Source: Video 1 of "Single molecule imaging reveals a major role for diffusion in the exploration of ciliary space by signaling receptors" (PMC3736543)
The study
The authors label single molecules of two signalling receptors, SSTR3 (a G protein-coupled receptor) and Smoothened, in primary cilia of living cultured mouse kidney cells (IMCD3), and ask how much motor-driven intraflagellar transport and how much diffusion contribute to their movement.

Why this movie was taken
It is a basic example of one SSTR3 molecule in a cilium, with no drug treatment mentioned. Cells stably express AP-SSTR3-GFP (red, pseudo-colour), which fills the cilium and shows its outline. BirA in the ER biotinylates the extracellular AP tag, and a very low dose of monovalent streptavidin-Alexa647 (green, pseudo-colour) marks only a few SSTR3 molecules at the cell surface; green over red can look yellow. Single panel; T marks the tip and B the base of the cilium. 60 frames, about 0.46 s apart (about 2 Hz); the printed clock runs from 0 to 27 s. Scale bar 2 µm.

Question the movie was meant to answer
How does a single labelled SSTR3 molecule behave over time in the ciliary membrane, in position, direction and speed along the base-tip axis?

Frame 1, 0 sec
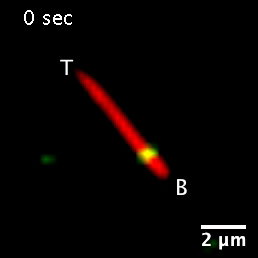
The primary cilium of this kidney cell is a microtubule axoneme wrapped in a membrane that is continuous with the plasma membrane but kept distinct by a barrier around the transition zone at its base. SSTR3, a somatostatin-binding GPCR, is concentrated in that membrane, and here the SSTR3-GFP pool fills a straight cilium about 6 µm long from base to tip. From other work, kinesin-2 drives intraflagellar transport (IFT) trains toward the tip and dynein-2 returns them, typically at several tenths of a µm/s in mammalian cilia. A receptor could ride these trains, diffuse laterally in the membrane, or switch between the two. The bulk GFP signal averages over many molecules and hides this, so sparse streptavidin-Alexa647 marks individual receptors.

At the start, one labelled SSTR3 sits within the ciliary membrane, a little over 1 µm from the base, so it is most likely already past the entry barrier. The fainter streptavidin signals away from the cilium could be receptors on the cell body or unbound label. One position cannot reveal the mode of movement: steady, directed runs would point to IFT, while frequent reversals with variable step sizes would favour diffusion, and staying put would suggest tethering.

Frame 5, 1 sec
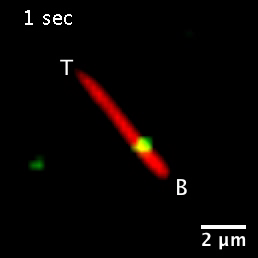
The labelled SSTR3 wanders back and forth along the proximal ciliary membrane, which looks more like lateral diffusion than a ride on one IFT train. The receptor first shifts about 0.2 µm toward the tip, then reverses by roughly 0.35 µm toward the base, and finally lies about 0.5 µm farther tipward, a net gain of only about 0.4 µm in just under 2 s. The first shift is close to the localisation error of about 0.1 µm, but the back-step clearly exceeds it. A train moving at several tenths of a µm/s could not produce that reversal unless the receptor let go and rebound, and the tipward step after it, averaging over 1 µm/s, is faster than usual for IFT.

The label almost vanishes in the next-to-last position, probably because Alexa647 blinked, since it reappears within one frame at the same site; it need not mean that the receptor left the cilium. Off the cilium, one signal is lost and then seen again about 0.5 µm from its first site, so it could be slow or stuck label that blinks. Others appear for a single frame and may be transient unbound label or fast-moving surface receptors.

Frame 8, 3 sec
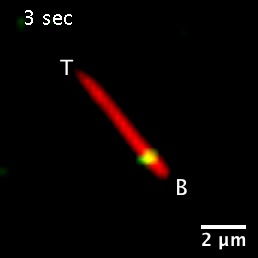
The labelled SSTR3 gives back the ground it gained, which strengthens the case for lateral diffusion. The receptor drifts about 0.2 µm toward the base, returns about as far tipward, then jumps roughly 0.6 µm toward the base in a single frame interval. Only that last step clearly exceeds localisation error. It leaves the receptor about 1.2 µm from the base, close to where it began 3 s ago.

The jump averages about 1.4 µm/s, faster than the IFT speeds usually reported in mammalian cilia, so a dynein-2 train would not easily account for it. Thermal motion in the membrane naturally mixes small steps with occasional large ones. Treated as diffusion, these three steps give very roughly 0.2 µm²/s, plausible for a membrane protein that is not tightly tethered. A brief pause between binding events remains possible, and the sample is too small to exclude short IFT rides.

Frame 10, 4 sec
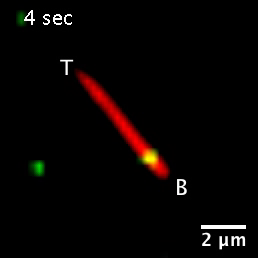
The labelled SSTR3 reverses again without going anywhere, as expected of a receptor diffusing laterally in the membrane. It moves about 0.3 µm toward the base, to roughly 0.9 µm from it, then returns almost the same distance within the next half second, for a net change below 0.1 µm. Both legs are about three times the localisation error, so the reversal is probably real. Each leg averages about 0.6-0.7 µm/s, so speed alone would not exclude an IFT train; the evidence is the prompt reversal. Riding trains both ways would require switching from dynein-2-driven to kinesin-2-driven transport within about one frame, which is possible but less economical. These two steps suggest about 0.1 µm²/s, the same order as before.

The receptor turns back short of the base, so this excursion does not test the entry barrier. Off the cilium, a streptavidin signal is back in roughly the place where one was seen about 2 s ago, so it is probably a slow surface receptor or stuck label.

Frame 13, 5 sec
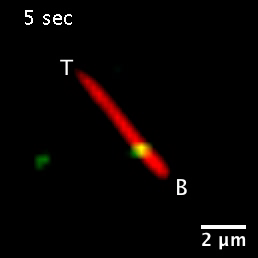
The labelled SSTR3 continues its random-looking walk, making a second short trip toward the base before moving farther tipward. It drifts about 0.3 µm baseward, to roughly 0.8 µm from the base, rebounds about 0.7 µm within one frame, then gains only about 0.1 µm more, which is within localisation error. The rebound averages about 1.5 µm/s, faster than usual IFT speeds. With the earlier fast baseward jump, large steps now occur in both directions, as diffusion predicts. These three steps again give about 0.2 µm²/s, although a brief motor ride or binding pause cannot be excluded.

The receptor ends about 1.6 µm from the base. Its label spreads slightly beyond one side of the SSTR3-GFP outline, possibly because it has moved around the membrane's circumference, though the offset is close to the resolution limit.

The off-cilium signal vanishes briefly and returns nearby, so it is probably a blinking, slow surface receptor or loosely attached label.

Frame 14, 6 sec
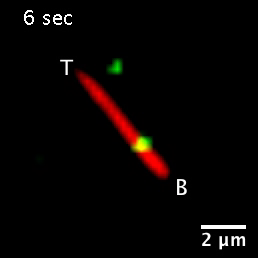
The labelled SSTR3 makes little headway along the cilium, moving only about 0.15 µm tipward to about 1.7 µm from the base, which is within localisation error. Following the similarly small previous step, this could be a brief tether to the axoneme or IFT machinery, but free diffusion explains it just as well: at about 0.2 µm²/s, roughly a quarter of half-second steps would be this short.

Most of the shift is across the cilium. The label overhung one side of the SSTR3-GFP outline and now overhangs the other, a change of about 0.25 µm, comparable to a typical ciliary diameter. The receptor may have diffused around the membrane's circumference, but the offset is too close to the resolution limit to be sure.

Off the cilium, one streptavidin label fades while another brightens more than 5 µm away, too far for one membrane receptor to travel in this time. They are probably separate surface receptors or loose labels.

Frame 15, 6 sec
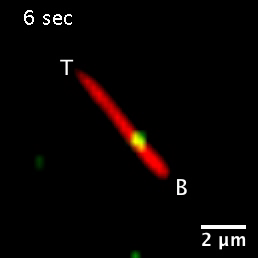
The labelled SSTR3 creeps tipward again, about 0.2 µm to roughly 1.9 µm from the base, and for the first time its recent movement also fits a slow motor ride. This step is near localisation error, but together with the two small ones before it the receptor has gained about 0.45 µm in 1.4 s, an average of about 0.3 µm/s, within the range reported for kinesin-2-driven IFT. Diffusion still explains it easily: at about 0.2 µm²/s a receptor would typically wander about 0.7 µm in that time, and three steps in the same direction occur by chance a quarter of the time. A train should carry the receptor steadily on; a reversal would favour diffusion.

The label still overhangs the same side of the SSTR3-GFP outline, so no new movement around the membrane is evident. Off the cilium, the label near the tip has gone, while a faint one persists almost in place, probably a slow surface receptor or stuck label.

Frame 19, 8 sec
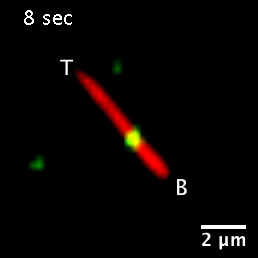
The labelled SSTR3 does not keep advancing, which weakens the motor-ride reading I raised in the last note. Over nearly 1.5 s it stays or slips up to 0.2 µm toward the base, then steps about 0.4 µm tipward in one frame, ending roughly 2.2 µm from the base. A kinesin-2 train at 0.3 µm/s would have carried it steadily on by more than 0.5 µm in this time; the net gain is only about 0.2 µm. The baseward drift is near localisation error, so a stall, rather than a true reversal, is the firmer evidence.

Before that last step came six consecutive steps of about 0.25 µm or less. The receptor may have bound briefly or met crowding, but a diffusing molecule watched for this long would show such a quiet stretch by chance perhaps one time in ten, so a drop in mobility is only a possibility.

The label dims and then brightens close by, probably an Alexa647 fluctuation rather than receptor exit or arrival.

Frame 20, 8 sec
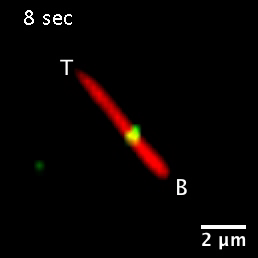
The labelled SSTR3 makes almost no progress along the cilium, shifting only about 0.1 µm tipward to roughly 2.2-2.3 µm from the base, so this frame cannot by itself separate diffusion from transport. A step this small is within localisation error. It would also match a slow kinesin-2-driven train, which at 0.3 µm/s would cover about 0.14 µm in half a second. But the receptor moved about 0.4 µm one frame earlier, so its pace is uneven, as expected of diffusion, perhaps with short binding pauses.

The label shifts about as much across the cilium and now projects mainly from one flank of the SSTR3-GFP outline. Motion around the membrane's circumference is possible, but the label is also smaller, and fewer photons would make its centre less certain.

Off the cilium, the label beside the tip disappears, while the other dims nearly in place, consistent with a slow surface receptor or stuck label.

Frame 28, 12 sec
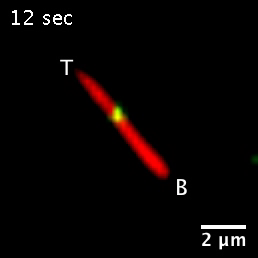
The labelled SSTR3 takes its longest excursion yet, first losing about 0.55 µm toward the base within 1 s, most of it in one frame, then moving tipward past mid-cilium to about 3.5 µm from the base. The baseward reversal argues against one continuous kinesin-2 ride, and shows that the receptor is free to move again.

The tipward stretch is a better IFT candidate: about 1.6 µm in 2.3 s, averaging 0.7 µm/s with no visible reversal. But its pace is very uneven. The receptor gains about 0.4 µm in one frame, then nearly stops, adding only about 0.2 µm over the next 0.9 s, and then takes steps of roughly 0.4 and 0.7 µm, the last at about 1.5 µm/s, faster than IFT usually runs. A train would have to stall and restart mid-run. At 0.2 µm²/s, typical diffusive displacement over that time is about 1 µm, so chance could produce this run, especially one picked out afterwards. Diffusion remains the simpler reading, without excluding a brief ride.

Two off-cilium labels disappear and return at nearly the same spots, so blinking, immobilised label is likely there.

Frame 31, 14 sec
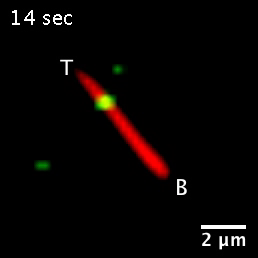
The labelled SSTR3 extends its tipward run and then stops short of the tip, so this stretch is the best IFT candidate so far, though not a convincing one. The receptor gains about 0.45 and then 0.4 µm in successive frames, reaching roughly 4.3 µm from the base. It then holds within localisation error at about 4.2 µm, nearly 2 µm from the tip.

Joined to the previous stretch, the run covers about 2.5 µm in 3.2 s, or 0.8 µm/s, at the fast end for kinesin-2. At 0.2 µm²/s, typical diffusive displacement over that time is about 1.1 µm, so this run is more than twice that. It would be uncommon by chance, but I picked it out afterwards. Its uneven pace and mid-cilium halt fit diffusion, although release from a train could also end a run this way.

The label nearly fades midway and recovers, probably an Alexa647 fluctuation, which makes that intermediate position less certain.

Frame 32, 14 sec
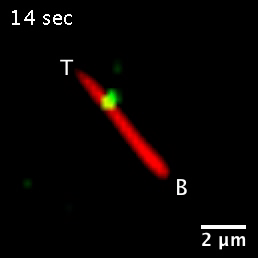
The labelled SSTR3 stops advancing along the cilium but shifts across it, so the fast tipward run has ended well short of the tip. Its distance from the base stays at about 4.2-4.3 µm, making nearly 1 s without clear axial progress. A kinesin-2 train at the run's 0.8 µm/s would have gained about 0.7 µm, so if the receptor was riding one, it has probably detached or the train has stalled. Two such short steps in a row should occur only a few percent of the time at 0.2 µm²/s, so brief binding is possible, but two steps are weak evidence.

The sideways shift is about 0.2 µm, somewhat less than a typical ciliary diameter and not much above localisation error. The receptor may have diffused around the membrane, which would argue against rigid attachment to one microtubule doublet. The SSTR3-GFP outline is a static reference image, however, so slight bending of the living cilium could produce the same offset.

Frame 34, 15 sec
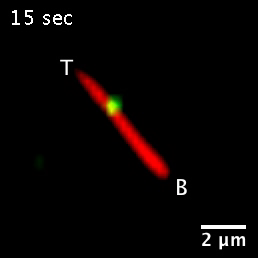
The labelled SSTR3 now slips back toward the base, about 0.1 µm and then 0.2 µm, to roughly 4 µm from it, so the earlier tipward run has begun to reverse well short of the tip. Neither step alone clearly exceeds localisation error, but from the run's end the receptor has lost about 0.5 µm in just under 2 s. That averages nearly 0.3 µm/s, slow enough for a dynein-2-driven train, yet less than the 0.9 µm or so expected of diffusion at 0.2 µm²/s. The drift therefore requires no motor.

Four consecutive steps of about 0.2 µm or less are uncommon in any one chosen stretch, but a diffusing receptor would often show such a series somewhere in a track this long. Brief binding or crowding is possible, not demonstrated. The label stays biased to the same flank, with no clear further movement around the membrane.

Off the cilium, the faint label that appears is back at a site occupied repeatedly before, so it is more simply blinking, stuck or very slow label than a receptor that diffused there.

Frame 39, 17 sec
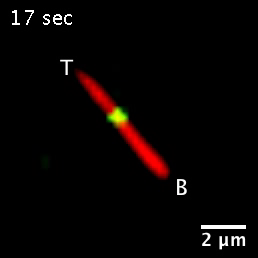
The labelled SSTR3 reverses twice and ends nearer mid-cilium, so the baseward drift in the last note was not one uninterrupted dynein-2 ride. The receptor slips slightly baseward (within localisation error), jumps roughly 0.6 µm tipward in one frame, then retreats about 1 µm over the next 1.4 s, ending about 3.5 µm from the base.

The retreat averages about 0.7 µm/s and its steps all point baseward, but they shrink from about 0.5 to 0.1 µm. Its pace is faster than the 0.4-0.5 µm/s averages reported for retrograde IFT in this cell type (PMC4171540), so a dynein-2 ride is possible but a poor match. Diffusion at 0.2 µm²/s would typically carry the receptor 0.7 µm in that time, so no motor is needed. The preceding jump, at about 1.3 µm/s, is also faster than usual IFT. These five steps give roughly 0.15 µm²/s, as before, so any binding or crowding that slowed the receptor was brief.

The label also moves from one flank to the middle of the SSTR3-GFP outline, through either circumferential diffusion or slight ciliary bending. The off-cilium label vanishes and returns within 0.3 µm, again like slow or stuck, blinking label.

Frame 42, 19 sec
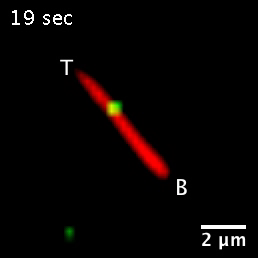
The labelled SSTR3 reverses once more and then pauses, so the baseward retreat ends in mid-cilium, well short of the base. It steps about 0.4 µm tipward in one frame, to nearly 3.9 µm from the base, then holds there within localisation error for nearly 1 s. The step alone (about 0.8 µm/s) could match a fast kinesin-2 train, but such a train would have gained about another 0.7 µm during the hold.

The hold could be brief binding or crowding, including tethering to a stalled train. It rests on only two short steps, however, and a diffusing receptor would often hover like this for two frames somewhere along its track, so the pause by itself is weak evidence.

Off the cilium, one label vanishes and returns within about 0.2 µm, again like blinking, slow or stuck label. A later one more than 3 µm away is probably a separate molecule.

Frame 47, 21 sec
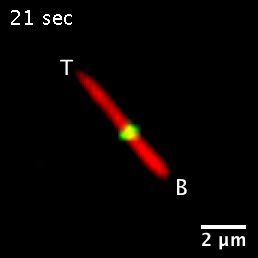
The labelled SSTR3 leaves its pause and travels toward the base, undoing much of the earlier tipward run, so anything that held it was brief. The receptor first moves about 0.4 µm tipward, reverses by about 0.45 µm, nearly stops for a frame, then takes baseward steps of roughly 0.5 and 0.6 µm. It ends about 2.6 µm from the base.

From its farthest point, which is less certain because the label dimmed there, the receptor retreats about 1.6 µm in 1.8 s. The direction would suit a dynein-2 ride, but the speed does not: the retreat averages 0.9 µm/s and its last two steps about 1.2 µm/s, two to three times the 0.4-0.5 µm/s averages reported for retrograde IFT in this cell type (PMC4171540), and the pace is uneven. At 0.2 µm²/s, diffusion would typically carry it about 0.9 µm in that time, so the retreat is long but possible by chance. All five steps again give about 0.2 µm²/s, so comparably large steps now occur in both directions, which favours diffusion without excluding a short ride.

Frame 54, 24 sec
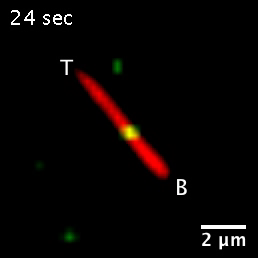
The labelled SSTR3 stops its baseward run about 2.6 µm from the base and stays there for roughly 3 s, its longest pause so far and the best candidate yet for temporary tethering or confinement. Its position scatters by less than 0.1 µm and spans under 0.3 µm, little more than localisation error. At 0.2 µm²/s it would typically have wandered about 1.1 µm, so a stretch this quiet would be rare at any chosen moment, well under 1% of the time. But I picked it out of a longer track, and a receptor diffusing at 0.1-0.2 µm²/s would show one this quiet somewhere in perhaps 2-15% of such tracks. A hold is therefore plausible, while a single constant diffusivity is not ruled out.

Even a train at 0.3 µm/s would have covered nearly 1 µm, so any dynein-2 ride has ended or stalled. If the receptor is held, a stationary train, an axonemal link or local crowding could do it, and the movie cannot distinguish these. Earlier quiet stretches occurred elsewhere along the cilium, arguing against one fixed anchoring site.

Off the cilium, one label repeatedly dims and returns at the same spot, as stuck, blinking label would.

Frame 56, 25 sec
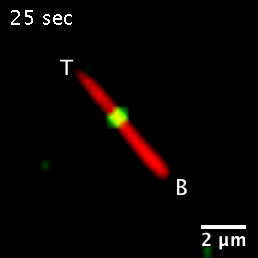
The labelled SSTR3 breaks out of its 3 s pause and heads back toward the tip, so if something held it, the hold was reversible. The receptor moves about 0.6 µm tipward in one frame and about 0.3 µm in the next, from roughly 2.6 to 3.5 µm from the base. Both steps exceed localisation error, so the escape is real.

The pair averages about 1 µm/s, fast for kinesin-2, and the first step alone is about 1.2 µm/s, above usual IFT speeds. At 0.2 µm²/s, diffusion would typically carry it 0.6 µm in this time, and a gain this large in either direction would occur more than one time in ten. These steps give about 0.2 µm²/s, similar to before the pause. That suits free diffusion, with or without a real hold in between, though two steps cannot exclude a short ride. The receptor entered the pause moving baseward and left tipward, which weakens the idea of one dynein-2 train stalling and resuming.

The label dims during the first step and brightens in the next, probably an Alexa647 fluctuation.

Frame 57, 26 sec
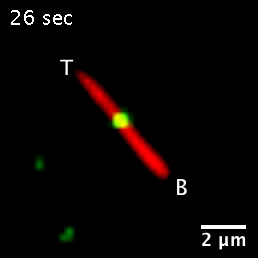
The labelled SSTR3 halts its tipward run near mid-cilium and may already be turning back, so its escape from the 3 s pause has not become a sustained kinesin-2 ride. It shifts about 0.2 µm toward the base, to roughly 3.1 µm from it. That is within localisation error, so the lack of further advance is firmer evidence than the reversal. A train keeping the run's 1 µm/s would have gained nearly 0.5 µm even in one frame, though release from a train or a stall would look the same.

Free diffusion needs no such switch: at 0.2 µm²/s, about a third of half-second steps would be this short. One short step therefore does not show renewed tethering.

Off the cilium, one streptavidin label returns or persists within 0.3 µm, like slow or stuck label. Another vanishes as a different one appears about 6 µm away, too far for one membrane receptor.

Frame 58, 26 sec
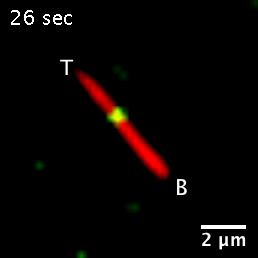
The labelled SSTR3 hovers near mid-cilium, recovering the ground it lost in the last frame, so the possible baseward turn did not develop into a dynein-2-driven return. It shifts about 0.2-0.25 µm tipward, to roughly 3.4 µm from the base, again close to localisation error. Two small, opposite shifts therefore leave it almost where its escape from the 3 s pause ended, nearly 1 s ago.

This step averages about 0.5 µm/s, which a kinesin-2 train could match, but a train riding throughout would have left a net gain. At 0.2 µm²/s, over 40% of half-second diffusive steps would be this short, so the data require neither a motor nor renewed tethering.

Off the cilium, one streptavidin label persists within 0.1 µm, as stuck or very slow label would. Another vanishes while one appears about 1.1 µm away, which could be a fast-diffusing surface receptor or two separate molecules.

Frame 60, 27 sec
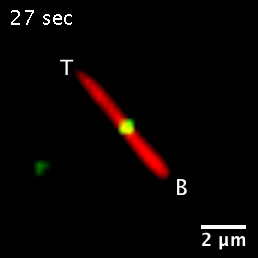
The labelled SSTR3 turns back toward the base and ends the movie still wandering in mid-cilium. It moves about 0.3 µm and then 0.35 µm baseward, to roughly 2.9 µm from the base. The average, 0.7 µm/s, is faster than the 0.4-0.5 µm/s averages reported for retrograde IFT in this cell type (PMC4171540), and two steps are in any case too few to show a ride. Diffusion at 0.2 µm²/s would typically carry the receptor 0.6 µm in this time. The label dims midway and recovers, making that intermediate position less certain.

Over 27 s the receptor has ranged from about 0.9 to 4.4 µm from the base without clearly reaching either end, and its net gain is only about 1.5 µm. A train at 0.5 µm/s would cross this cilium in about 12 s. Repeated reversals and uneven steps therefore favour mainly lateral diffusion. The 3 s pause may have been a real hold, and short IFT rides, especially in the long tipward run, are not excluded. One trajectory cannot give their share across the SSTR3 population.

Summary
The primary cilium of this IMCD3 cell holds SSTR3 in a membrane continuous with the cell surface but bounded by a barrier at its base. Receptors there can diffuse laterally or be carried by IFT trains along the axoneme. The labelled SSTR3 mostly wandered. It began about 1.3 µm from the base and moved back and forth from 0 to 5 s, coming within about 0.9 µm of the base. It took small steps around 5-8 s, lost about 0.6 µm, then moved unevenly tipward to about 4.4 µm by roughly 13-14 s. It reversed repeatedly (15-20 s), retreated to about 2.6 µm by 21 s, and stayed there for about 3 s. It then escaped tipward and ended near 2.9 µm. Its apparent diffusivity over the whole track was about 0.11-0.14 µm²/s. Successive steps were not anticorrelated, so localisation error adds little; averaging during each exposure could instead make the true value somewhat higher. Lateral diffusion explains most of the track. Temporary holds and short motor rides remain possible.

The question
The movie answers partly. Position and direction are clear: SSTR3 stayed between about 0.9 and 4.4 µm from the base, reversed often, and gained only about 1.5 µm in 27 s. Speed was uneven, from near zero (21-24 s) to frame-to-frame averages of 1.2-1.5 µm/s in both directions, faster than the 0.3-0.7 µm/s usually reported for mammalian IFT (PMC4171540). Prompt reversals at 3-5 s and 15-20 s argue most strongly against continuous transport. The run ending near 14 s (about 2.5 µm in 3.2 s) is the best IFT candidate. The retreat ending at 21 s, at 0.9 µm/s, is a poor match to retrograde IFT. Roughly half-second sampling and one molecule leave the split between diffusion and transport open.

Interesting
1. SSTR3 took small steps at different places, longest at 21-24 s. It may bind a stalled IFT train, the axoneme or a crowded membrane patch. But a receptor with one constant diffusivity would show a pause this quiet somewhere in a few to about 20% of tracks this long, so confidence in a real hold is low to moderate. Faster tracking of many molecules with a co-imaged IFT protein could test it. Because SSTR3 carries redundant ciliary targeting sequences in its third intracellular loop and C-terminal tail (PMC7772773), mutants of each should be compared.

2. The tipward run to 14 s averaged 0.8 µm/s, over twice the typical diffusive displacement. In another movie of this study, GFP-IFT88 foci in IMCD3 cilia moved tipward at about 0.5-1 µm/s, so a brief kinesin-2 ride fits the average speed. But the receptor nearly stopped for about 1 s within the run, and I chose it afterwards, so confidence is low. Two-colour tracking with IFT88, or acute inhibition of an engineered kinesin-2, would test it.

3. SSTR3 stayed inside for 27 s despite starting near the base. Freely diffusing at 0.1-0.2 µm²/s, it would have come within 0.3 µm of the base in roughly 60% of such tracks, so its not doing so is unremarkable. The movie therefore does not test the base barrier. Comparing many tracks in normal and transition-zone-mutant cells would show whether receptors rebound or escape.

